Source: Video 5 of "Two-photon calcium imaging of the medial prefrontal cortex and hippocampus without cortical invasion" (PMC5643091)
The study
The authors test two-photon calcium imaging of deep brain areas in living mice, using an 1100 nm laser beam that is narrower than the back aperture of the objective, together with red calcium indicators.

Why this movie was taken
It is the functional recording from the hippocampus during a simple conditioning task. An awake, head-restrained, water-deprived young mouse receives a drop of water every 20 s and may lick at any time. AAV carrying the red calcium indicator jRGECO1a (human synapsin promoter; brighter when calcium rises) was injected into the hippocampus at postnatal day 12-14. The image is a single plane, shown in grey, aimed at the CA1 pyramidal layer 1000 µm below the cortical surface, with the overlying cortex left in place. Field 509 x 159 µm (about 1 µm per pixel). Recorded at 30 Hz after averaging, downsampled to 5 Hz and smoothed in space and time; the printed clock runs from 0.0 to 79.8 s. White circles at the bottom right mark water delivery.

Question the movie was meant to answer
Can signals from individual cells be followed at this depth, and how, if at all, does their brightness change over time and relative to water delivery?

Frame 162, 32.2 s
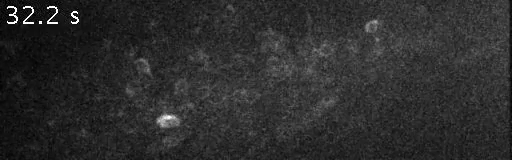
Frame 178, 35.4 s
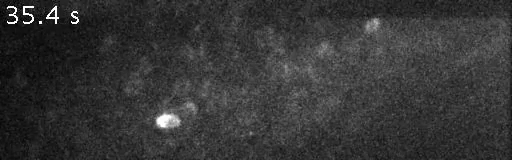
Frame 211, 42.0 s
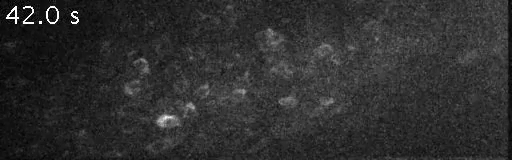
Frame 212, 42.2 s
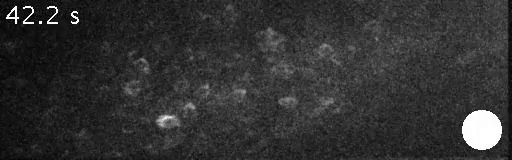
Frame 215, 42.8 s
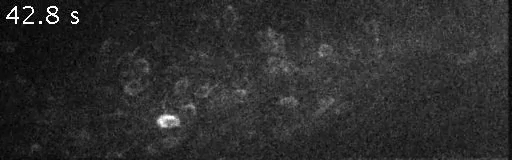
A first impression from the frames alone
One neuron brightens in steps and does not return to its starting level. Seen: the soma is a faint arc at 0.0 s, a modest ring through about 27 s, clearly brighter from about 30 s and dominant from about 43 s. Its later low points far exceed its early peaks between jumps, and no other cell does this. Known: jRGECO1a decays in well under a few seconds, so one burst cannot hold this level. Inference: persistent firing or a lasting gain in excitability or input would be the interesting biology. Calcium overload in a stressed or overexpressing cell, local laser effects or slow focus drift are the alternatives.

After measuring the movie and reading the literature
One hippocampal neuron stays bright for half a minute
One of 50 measured bright spots in this mouse hippocampus movie goes from dim to bright for most of the second half, but it drops back to its earlier level once on the way, and a stretch of continued, reversible activity fits better than a permanent jump or a focus shift, although the cause was not tested.

What cannot be tested comes first: this is one cell for 80 s, with no licking, running, voltage, second colour or z-stack of the same field. Cause and cell type are inference.

Seen: a large oval neuron in CA1 changes from one of many dim cells to the brightest object. Its median is 38 units before 29.4 s and about 111 after 40 s. Among 50 measured spots it is the only one to do this; the other 49 scatter around no change.

The claim that it never comes back is wrong. At 40 s it drops within about a second to 45, its level before the first step, with the plane matching that of the following seconds. Three of three troughs between 29.4 and 42 s lie below its highest early peak; 7 of 8 after 42.4 s lie above it, and the last falls to 59. The sustained run is 42.4 to 76.4 s. The stretch from 35.2 to 39.6 s includes a real movement out of plane and should be set aside.

Focus drift is a poor main cause: the field with this cell masked keeps its structure, three puncta and a neighbour stay steady, and 7 of 12 sharp rises come without field-wide change. The other five coincide with field brightening. One measurement goes against me: the nucleus is relatively brighter late (0.56 against 0.44), even in little-saturated frames, so a small focus change or a stressed cell is not fully excluded.

The cell's fast fluctuations also appear in thin processes in the plane, well above time-shifted controls. Sharp falls persist while it is bright, and the indicator's published half-decay is 0.39 s. I infer continuing activity. Whether the cell is an interneuron is undecided: 11 of 13 comparison cells lack such processes, two near this cell's soma or branches do not, and a tilted pyramidal cell could look the same.

The paper does not discuss it. In another CA1 field, 1 of 10 plotted traces (Fig 5D, cell 7) is quiet and then elevated. The paper's rolling baseline would absorb much of this shift. Video 3 shows shorter elevations, none held for half the movie.

State-linked activity of CA1 interneurons and induced barrage firing of 30-50 s are known. What is left is one more example, useful mainly as a warning that rolling baselines can hide slow activity.

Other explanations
1. Focus drift toward the cell centre: about 0.07 as the main cause. Against: T-masked field correlation between 12-29 s and 52-80 s averages is 0.83-0.87; 3 of 3 puncta steady (29.4/29.8, 26.8/29.0, 25.4/27.2); neighbour K 20 µm away steady (15.9 to 17.5); the shape correlates 0.91-0.96 with the early image. For: nucleus/rim 0.44 to 0.56, and one true excursion at 35.2-39.6 s. No z-stack to settle it.
2. Neuropil or gain change: <0.02. Local background returns to about 52.
3. Calcium overload or stressed, overexpressing cell: about 0.1. For: very bright, viral expression, deep imaging power, nucleus/rim increase. Against: return to 45 at 40 s, fast transients persist. Survival is untestable. The paper's GFAP/Iba1/HSP images are tissue-level and cannot address one cell.
4. Laser effect or photoswitching: about 0.03. Known with blue light for this indicator family; all cells were scanned alike, 1 of 50 rose, and it reversed.
5. Lasting gain in excitability, or barrage/persistent firing as a specific mechanism: about 0.08. Not excluded; the return at 40 s counts against a lasting gain.
6. Movement or arousal state driving the cell: compatible with the best explanation; 5 of 12 rises coincide with field-wide events, 7 of 12 do not. No behaviour trace.

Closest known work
Nearest: PMC5643091 (source, opened), Fig 5D cell 7 (1 of 10 traces), same region and indicator. Left as new: only one further cell with a longer (34 s) elevated run and signal in its processes.
PMC6428725 (passages read): calcium in CA1 oriens/alveus interneurons with in-plane dendrites in awake mice, patterns set by locomotion. Differs: cell class and running known; I found no half-minute level shift in the passages read.
PMC6850773 (passages read): CA1 SOM and PV interneurons with broad fields and locomotion- or immobility-linked activity. Differs: identified cells, behaviour tracked.
PMC3952511 (passages read): barrage firing about 36 s in neocortical cells in vivo (anaesthetised, induced) and about 48 s in CA1 neurogliaform cells in slice. Differs: induced and recorded electrically.
PMC4846379 (passages read): jRGECO1a half-decay 390 ms, blue-light photoswitching.
PMC11501041 (passages read): CA1 interneuron networks; no match.
PMC7072216, PMC8009666, PMC10062487: search openings only, persistent firing in CA1 pyramidal cells in vitro.

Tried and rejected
- Permanent step: rejected, level 45 at 40 s and 59 at 77.8 s.
- Lateral drift: registration shifts within 0.5 px.
- Focus drift: not supported by field structure, 3 puncta or neighbour K; the method detects the true 35-39 s excursion. Nucleus/rim ratio goes the other way and is left open.
- Shared rise: absent in 49 of 49 other spots at T's scale.
- Water locking: four deliveries, undecided.
- Processes as a trend artefact: rejected by high-pass, global regression and 60 time-shift nulls. As proof of an interneuron: rejected, since D and E also score and basal dendrites fit. The ten-degree angular profile was noisy and not used.
- Soma size as proof of an interneuron: rejected, overlap with neighbours.
- 'None of the steps match field-wide events': narrowed to 7 of 12.

